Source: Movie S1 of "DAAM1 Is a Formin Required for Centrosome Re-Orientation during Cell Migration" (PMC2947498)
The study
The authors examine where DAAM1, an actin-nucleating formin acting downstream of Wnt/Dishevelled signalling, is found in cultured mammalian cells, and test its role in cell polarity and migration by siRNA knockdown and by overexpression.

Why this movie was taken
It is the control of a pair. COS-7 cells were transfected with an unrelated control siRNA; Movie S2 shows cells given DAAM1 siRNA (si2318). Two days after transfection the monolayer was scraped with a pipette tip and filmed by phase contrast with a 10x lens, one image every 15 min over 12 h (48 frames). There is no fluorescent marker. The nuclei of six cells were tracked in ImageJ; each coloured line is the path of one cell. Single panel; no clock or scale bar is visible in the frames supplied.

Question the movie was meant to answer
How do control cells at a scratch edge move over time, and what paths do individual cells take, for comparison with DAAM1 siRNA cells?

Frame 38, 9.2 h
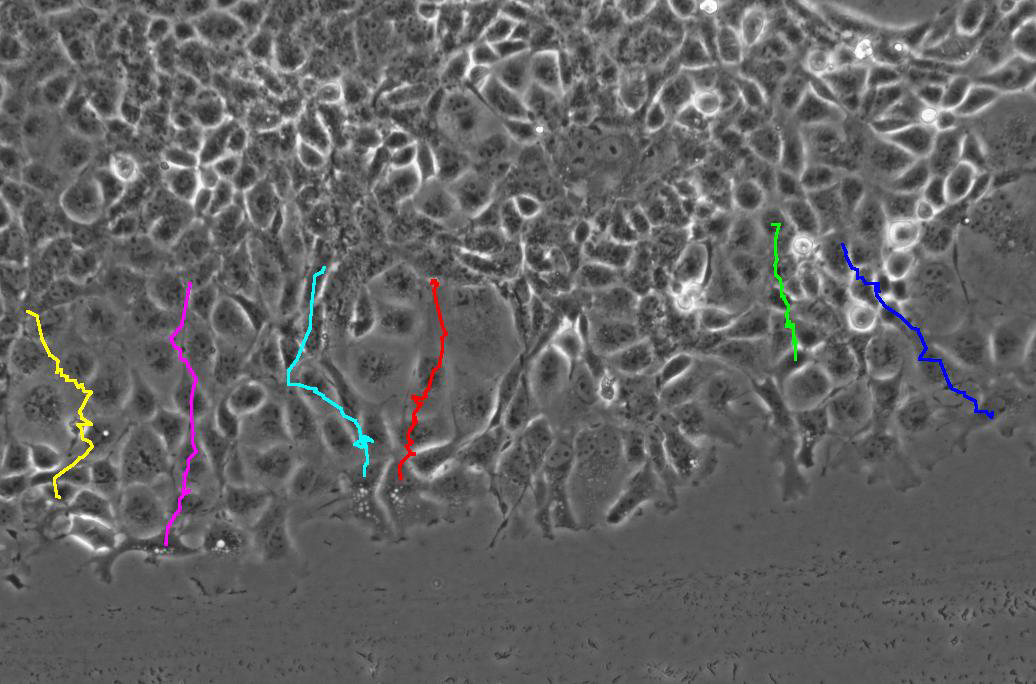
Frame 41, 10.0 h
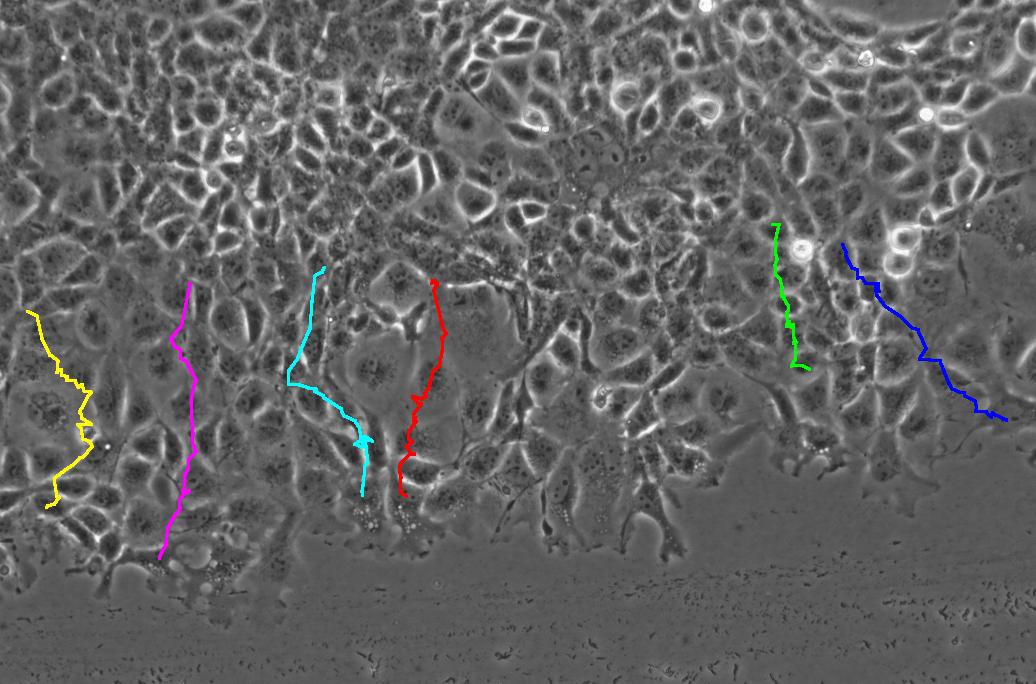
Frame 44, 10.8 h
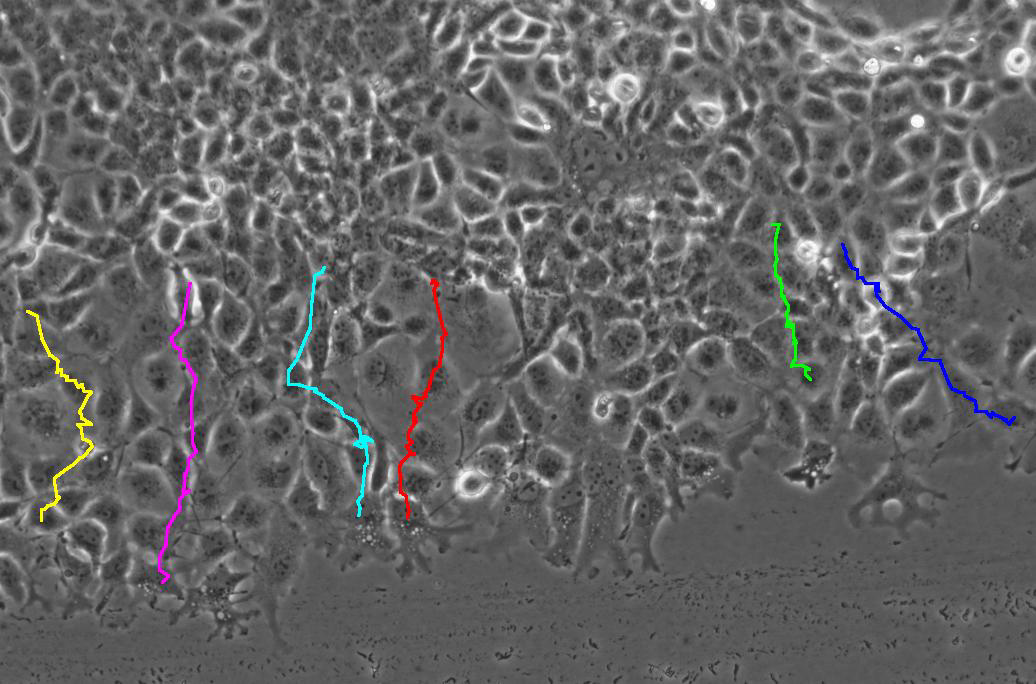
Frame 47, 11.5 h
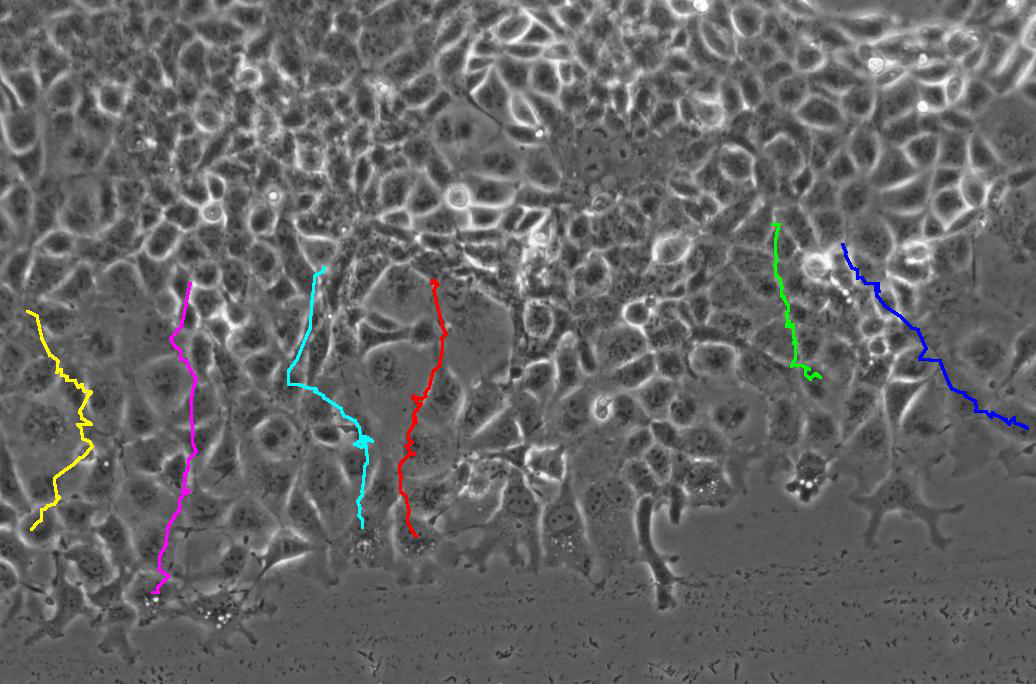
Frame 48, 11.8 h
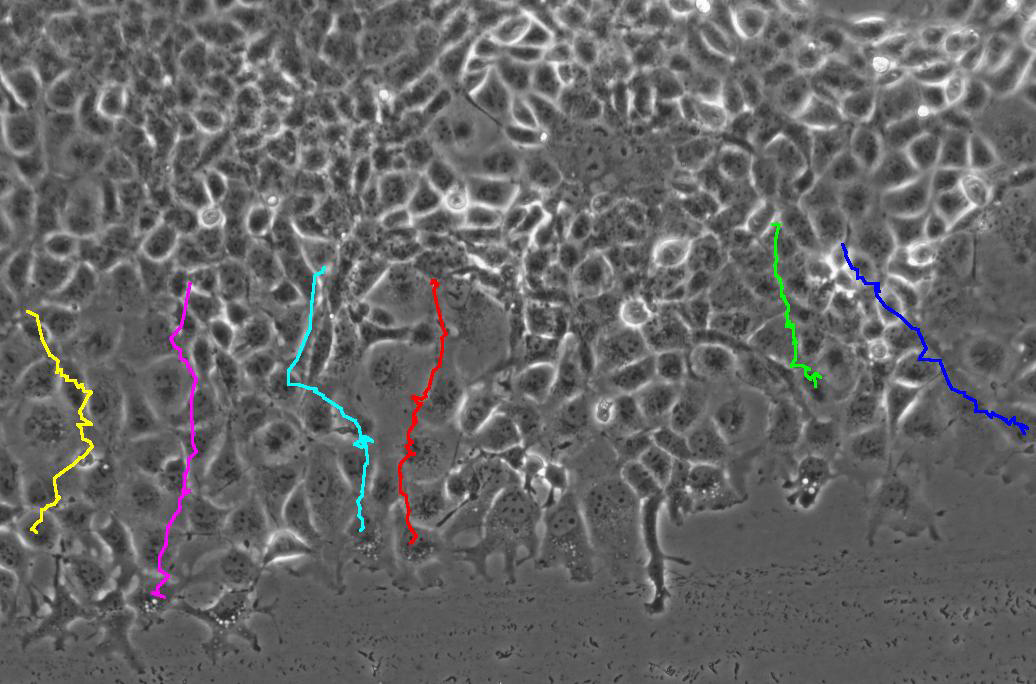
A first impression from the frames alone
Flat, non-rounding division with a possible three-way cleavage pattern that stays open. A dark chromatin mass forms in a cell that stays flat (about 9.2 h). Bright curved furrows follow at 9.5-10.0 h. Instead of fading as daughters respread, several concave arcs seem to meet near one point and remain visible to the end, almost 2 h later. The contact sheets seem to place this event inside the rounded group, rather than simply behind the foremost cell as the notes say. Three meeting furrows would fit a tripolar division of a polyploid cell. The arcs could instead be clefts opened by tension as the daughters are pulled apart by cells in front. It is known that most adherent mammalian cells round at mitosis and that polyploid cells are prone to multipolar spindles. Applying that here is inference.

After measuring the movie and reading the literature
Three-way division is ordinary two-way, plus a neighbour
One cell squeezed between large flat cells divides into what look like two daughters, and a third dark body that makes it resemble a three-way split first appears outside the dividing cell's outline.

The first reader saw a flat cell divide without rounding, with three furrows meeting at one point and staying open, and suggested tripolar division of a polyploid cell. Two things cannot be tested here: there is no DNA or spindle label, so pole number is never seen, and the third dark body cannot be followed before frame 41. All statements concern one event.

A division very probably is there. One nucleus sits at about (400,320) until frame 40; in frame 41 (10.0 h) bright arcs meet at that point with a body on each side. Drift is at most 1 px. The dark mass is the cell's own nucleus, tracked from frame 30. It is about as large as the nucleus above and smaller than that of the big cell below. The cell does draw in and brighten at frames 39-40, so it is not wholly flat.

The three-way reading depends on the third body, below-left in frames 42-44. I outlined the mother in frame 40 and asked how much of each later body lay inside. For the third body it was 0% in frames 41 and 42 and 13-15% in frame 43. For the two bodies beside the cleft it was 67-100% in frames 41-42. In a visible ordinary division in the same movie, 2 of 2 daughters lay 96-99% inside. The bright line between third body and left daughter is nearly where the mother's outer border was in frames 39-40. The third body then grows from 51 px to about 400 px and its tip moves towards and past the cleft. This meets the first reader's own refutation test for that arc.

Some measurements do not favour my reading. The site of the third body is bright, not dark, in frames 38-40, so it appears only at cleavage. The outline leaks into adjoining cells on sides away from the key border. The right-hand body is Y-shaped in frame 41. No plate or anaphase is resolved in the target, though both are in the control. Which cell owns the third body, and what moves it, are inference. I leave about 8% for a tripolar division.

The source paper uses these movies for migration only. Division with little rounding is known (PMC5778756), and neighbours exchanging contacts around daughters is described in organoids (PMC12324399). True tripolar mitosis exists in transformed lines but this event does not need it. Nothing is left as new: a two-way division with another cell moving in, of low interest.

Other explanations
Tripolar division: about 8%. For: three dark bodies around a meeting point in frames 42-44, a Y-shaped right-hand body in frame 41, a third body not seen before cleavage. Against: 0% overlap of the third body with the mother's outline in frames 41-42; it starts small and grows in from the left; the Y becomes one oval by frame 42. Polyploidy is not supported by nuclear size, which is only a rough guide.

Third lobe of the mother beneath or beyond the visible border (thin lamella not seen in phase): about 4%. Against: the bright border is continuous. Cannot be excluded without a membrane label.

No division, separate cells meeting: about 3%. Against: one nucleus stays in place to frame 40, then two bodies straddle that site in frame 41.

Clefts opened by tension from leading cells: not exclusive, perhaps 10% as a contributor to the lasting arcs. For: the right daughter moves from x 411 to 422 in frames 43-48. Against: the space fills with a dark body rather than bare substrate. Cause of the movement is untested.

Codec, focus or drift artefact: under 1%.

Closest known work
Nearest opened: PMC5778756 (passages read). Rap1*-flattened HeLa cells divide flat; PtK1 and LLC-PK1 cells are said to stay relatively flat in mitosis; with Taxol some flat cells divide multipolarly. Same: division with little rounding. Differs: labelled spindles, other or engineered cells.

PMC12324399 (passages read): intestinal organoids; neighbour exchange accompanies 64% of daughter reinsertions, daughters sometimes separate (about 9%). Same: neighbours rearrange around new daughters. Differs: columnar tissue, basal plane.

PMC6562445 (passages read): Dictyostelium 'midwife' cells cross a cleavage furrow. Similar look only; no such help is shown here.

PMC2289843 (passages read): true tripolar mitosis with H2B-GFP, about 1% multipolar in HEK293; the evidence the claim would need.

PMC4696517 (passages read): MDCK cells round against or escape confinement. Context only.

PMC3208627 (not opened, abstract): more multipolar mitosis in tetraploid cells without p53 function.

Left as new: nothing beyond one more unlabelled example.

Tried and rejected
Third daughter: fails the outline test in frames 41-42, which finds 2 of 2 known daughters in the control. Giant mother: not supported by nuclear size. Drift or repeated frames: no. Outline of the mother in frame 39: leaks downwards, so not used as evidence. Tracing the third body back before frame 41: failed, its site is bright. Counting bright round cells as mitoses: contaminated by floating debris. Transient-brightness search: good controls in the main movie, mostly debris in S2.

